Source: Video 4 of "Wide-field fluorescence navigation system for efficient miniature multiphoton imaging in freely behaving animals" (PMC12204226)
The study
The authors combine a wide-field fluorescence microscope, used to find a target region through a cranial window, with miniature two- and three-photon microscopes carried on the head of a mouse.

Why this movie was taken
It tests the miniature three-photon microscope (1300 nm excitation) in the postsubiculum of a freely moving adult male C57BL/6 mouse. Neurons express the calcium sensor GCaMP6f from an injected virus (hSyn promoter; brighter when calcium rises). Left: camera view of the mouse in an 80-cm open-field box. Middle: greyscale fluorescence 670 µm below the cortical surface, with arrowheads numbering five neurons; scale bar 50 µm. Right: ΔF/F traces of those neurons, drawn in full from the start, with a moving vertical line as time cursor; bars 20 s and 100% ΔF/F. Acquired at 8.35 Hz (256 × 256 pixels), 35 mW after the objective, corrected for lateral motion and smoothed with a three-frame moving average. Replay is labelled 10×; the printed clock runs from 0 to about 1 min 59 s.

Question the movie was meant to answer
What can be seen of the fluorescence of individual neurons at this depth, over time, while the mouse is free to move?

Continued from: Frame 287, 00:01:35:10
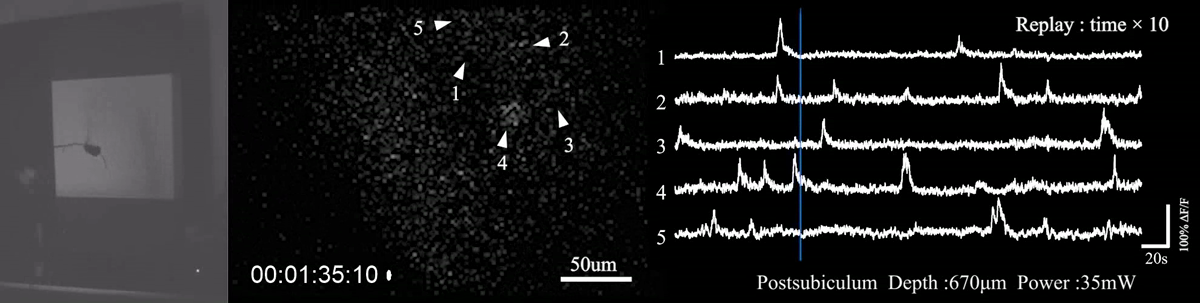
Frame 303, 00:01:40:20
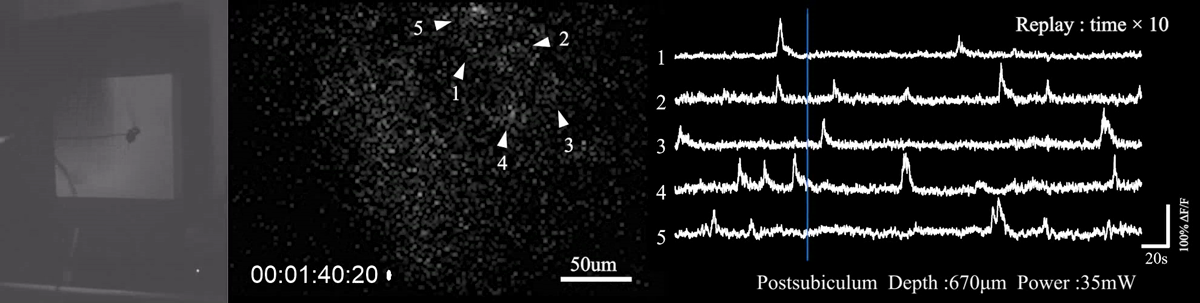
Neuron 4 is clearing the calcium from its third burst slowly: its compact soma is still visible at 96–97 s, weakens by 98 s and merges with the speckle by 99 s. Its trace is back near baseline, so this late brightness is mostly residual calcium, perhaps with a few late spikes, and resting fluorescence.

As it fades, a patch at the field's edge beyond arrowhead 5 flares by 99 s and is weaker by 99.7 s. Neuron 5's trace shows no matching peak, so this is probably a brief burst in an unnumbered neighbour. The edge of the tissue dims just before the flare, so a shift of the focal plane or of the field could contribute. Neurons 1–3 stay quiet.

Tail and tether show the mouse rotating in one direction through roughly three-quarters of a turn by 99 s while walking. The handover would suit different preferred headings, but the flare weakens while the body line nearly holds, and position changes too.

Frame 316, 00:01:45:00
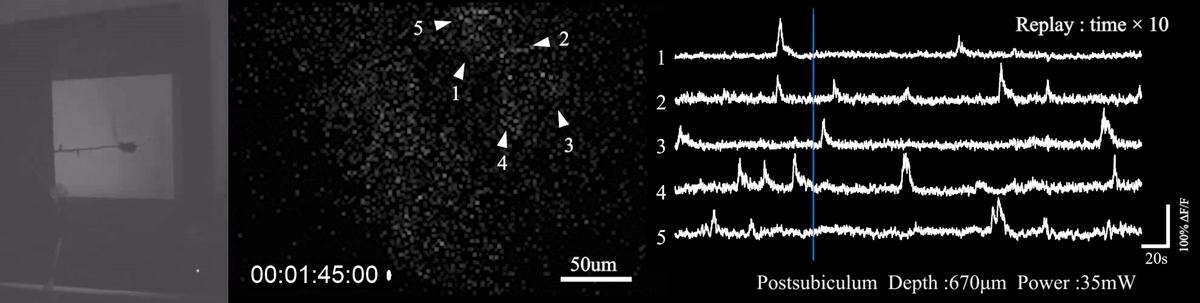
The five numbered neurons stay near resting calcium for more than four seconds. Their traces are flat at the cursor, and no compact soma persists at any arrowhead. Neuron 4 shows only faint, flickering signal without a trace rise, which fits its third burst having been cleared. Neuron 3's next transient is several seconds ahead. Weak unnumbered signals come and go: one well beyond arrowhead 3 at about 100–102 s, and the neighbour beyond neuron 3 for about a second near 104 s, perhaps a few spikes. The patch beyond arrowhead 5 also waxes and wanes, so the flare near 99 s may have been partly resting fluorescence or focal shift rather than a distinct burst.

The mouse stays in nearly one place but turns through more than half a turn in one direction, ending with its body toward the tether's side. A shadow covers much of the floor until about 104 s and is gone by 105 s, probably cast by someone near the box. Postsubicular cells can use visual landmarks (PMC6124005), yet neither the lighting change nor the turn evokes a detectable response in the numbered cells. Preferred headings elsewhere, lack of tuning or too few spikes remain possible.

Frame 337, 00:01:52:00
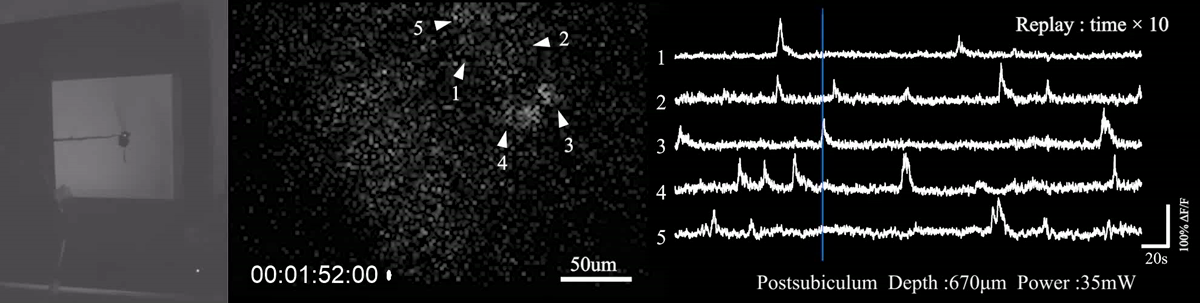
Neuron 3 is firing for the first time since the opening seconds. Its soma is not clearly raised until about 110.5 s, then stands out as a compact patch at its arrowhead by 112 s, as the cursor reaches its second transient. That rise within about a second or two probably reflects a burst driving calcium in faster than it is extruded.

A second, broader patch gathers between arrowheads 3 and 4, already faint at 110.7 s and clear at 112 s. Its centre lies about 7 µm from neuron 4's soma, more than the tissue has shifted, and that cell's trace shows no matching large peak, so it is probably an unnumbered neighbour, although neuron 4 cannot be excluded. Neurons 1, 2 and 5 stay quiet, which argues against a shared brightness change.

The mouse turns through about a quarter turn in nearly one place, and its body line is nearly fixed from about 108 s. Both cells brighten two or three seconds after the turn, with the body already still, so the turn itself did not start them. Neuron 3 also stayed silent when the body held a similar heading near 84 s. A small head movement, a slow input or shared drive could explain the joint rise.

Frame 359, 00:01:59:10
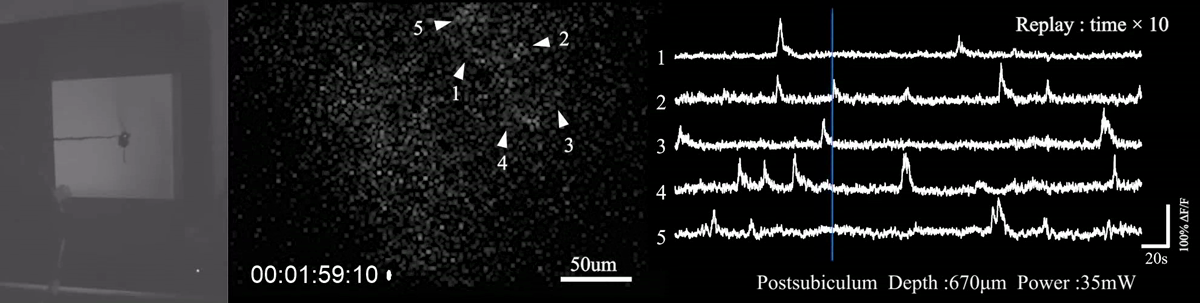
Neuron 3 is ending its second burst, and the unnumbered neighbour between arrowheads 3 and 4 outlasts it. Neuron 3's soma has lost about half of its rise by 114 s and most of it by 116 s, and its trace nears baseline by about 118 s. The neighbour is brightest near 113.3 s, remains compact until about 116–117 s, then fades to a remnant, roughly a quarter of its peak rise, by 119 s. This offset supports two separate cells, and neuron 4's flat trace still favours a neighbour. Its slower fade probably reflects repeated spikes before calcium extrusion took over. Neuron 2's trace starts to rise at the cursor, but no soma is clear there yet.

The mouse is almost motionless: body, tail and the bright spot on its headpiece keep their places while both cells decline. Neither cell's calcium therefore follows body heading here, as it would if heading alone drove steady firing; adaptation, a brief input or a small head turn below the camera's resolution could end the bursts. Over two minutes, single-cell transients can be followed at 670 µm in a moving mouse, but tuning to head angle stays untested.

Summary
The labelled postsubicular neurons mostly rest at low calcium and fire in sparse, separate episodes. Firing probably opens voltage-gated calcium channels, and GCaMP6f brightens until calcium is cleared. Neuron 3 was active from about 2 s, peaked near 4 s and recovered over some ten seconds. Neuron 5 responded weakly near 23 s, strongly at about 28–35 s and more weakly at 57–60 s. Neuron 2 gave a weak event near 37 s and a clear one near 78 s, overlapping neuron 1's larger response, which peaked near 79 s and left a tail until about 89 s. Neuron 4 was active at about 48–52 s, 67–73 s and 89–98 s. Neuron 3 returned at 111–116 s. Unnumbered patches, probably other cells, were bright near 10, 29, 53, 63, 99 and 113 s. Tail and tether make body heading readable: the mouse rotated through many full turns, and the cells were silent through most of them. Field-wide dimming without a shared ΔF/F fall was probably axial shift or altered light delivery. The cursor covers only the first third of the plotted traces.

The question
The movie answers this well for strong events. Individual somata at 670 µm can be seen brightening and fading over seconds while the mouse moves, and their timing matches the traces to within about a second. The best examples are neuron 3 near 4 s, neuron 5 near 29 s, neuron 4 near 49, 68 and 91 s, and neurons 1 and 2 at 78 s. The frame at 54 s shows compact somata against speckle; those at 0 and 21 s show that resting cells are hardly resolved. Weak events, such as neuron 2 near 37 s, lean on the trace. Tissue moved sideways by no more than about 2 µm after correction, so lateral motion does not create these events; axial motion is not excluded. Single spikes cannot be established, and the head's angle on the body is not measured, so tuning stays untested.

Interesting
1. Neurons 1 and 2 brightened almost together near 77 s while the body was nearly still, but neuron 2 faded first, and its weak event near 37 s occurred without neuron 1. They could share input or have overlapping, offset tuning. I am confident of the overlap, not its cause. Track head angle and test whether their correlation persists in darkness and sleep.

2. Body heading alone does not predict firing. Neuron 4's first burst came with the body facing roughly opposite to its direction in the third. Neuron 5's three responses all came during the same quarter-turn swing, yet other passes gave none. In mice most excitatory postsubicular cells are head-direction cells (PMC11001581), so this could mean that the head pointed elsewhere than the body, that spikes were missed, or that these cells also need position or movement. Confidence is moderate, from tail and tether; a head-mounted orientation sensor would settle it.

3. Neuron 3 and the neighbour between arrowheads 3 and 4 lit up together near 111 s, two or three seconds after the mouse had stopped turning, and both faded while body and headpiece stayed put. A brief input with adaptation is possible, as are small head turns. Confidence in the dissociation is fairly high, in its cause low; simultaneous electrophysiology with head tracking would separate them.

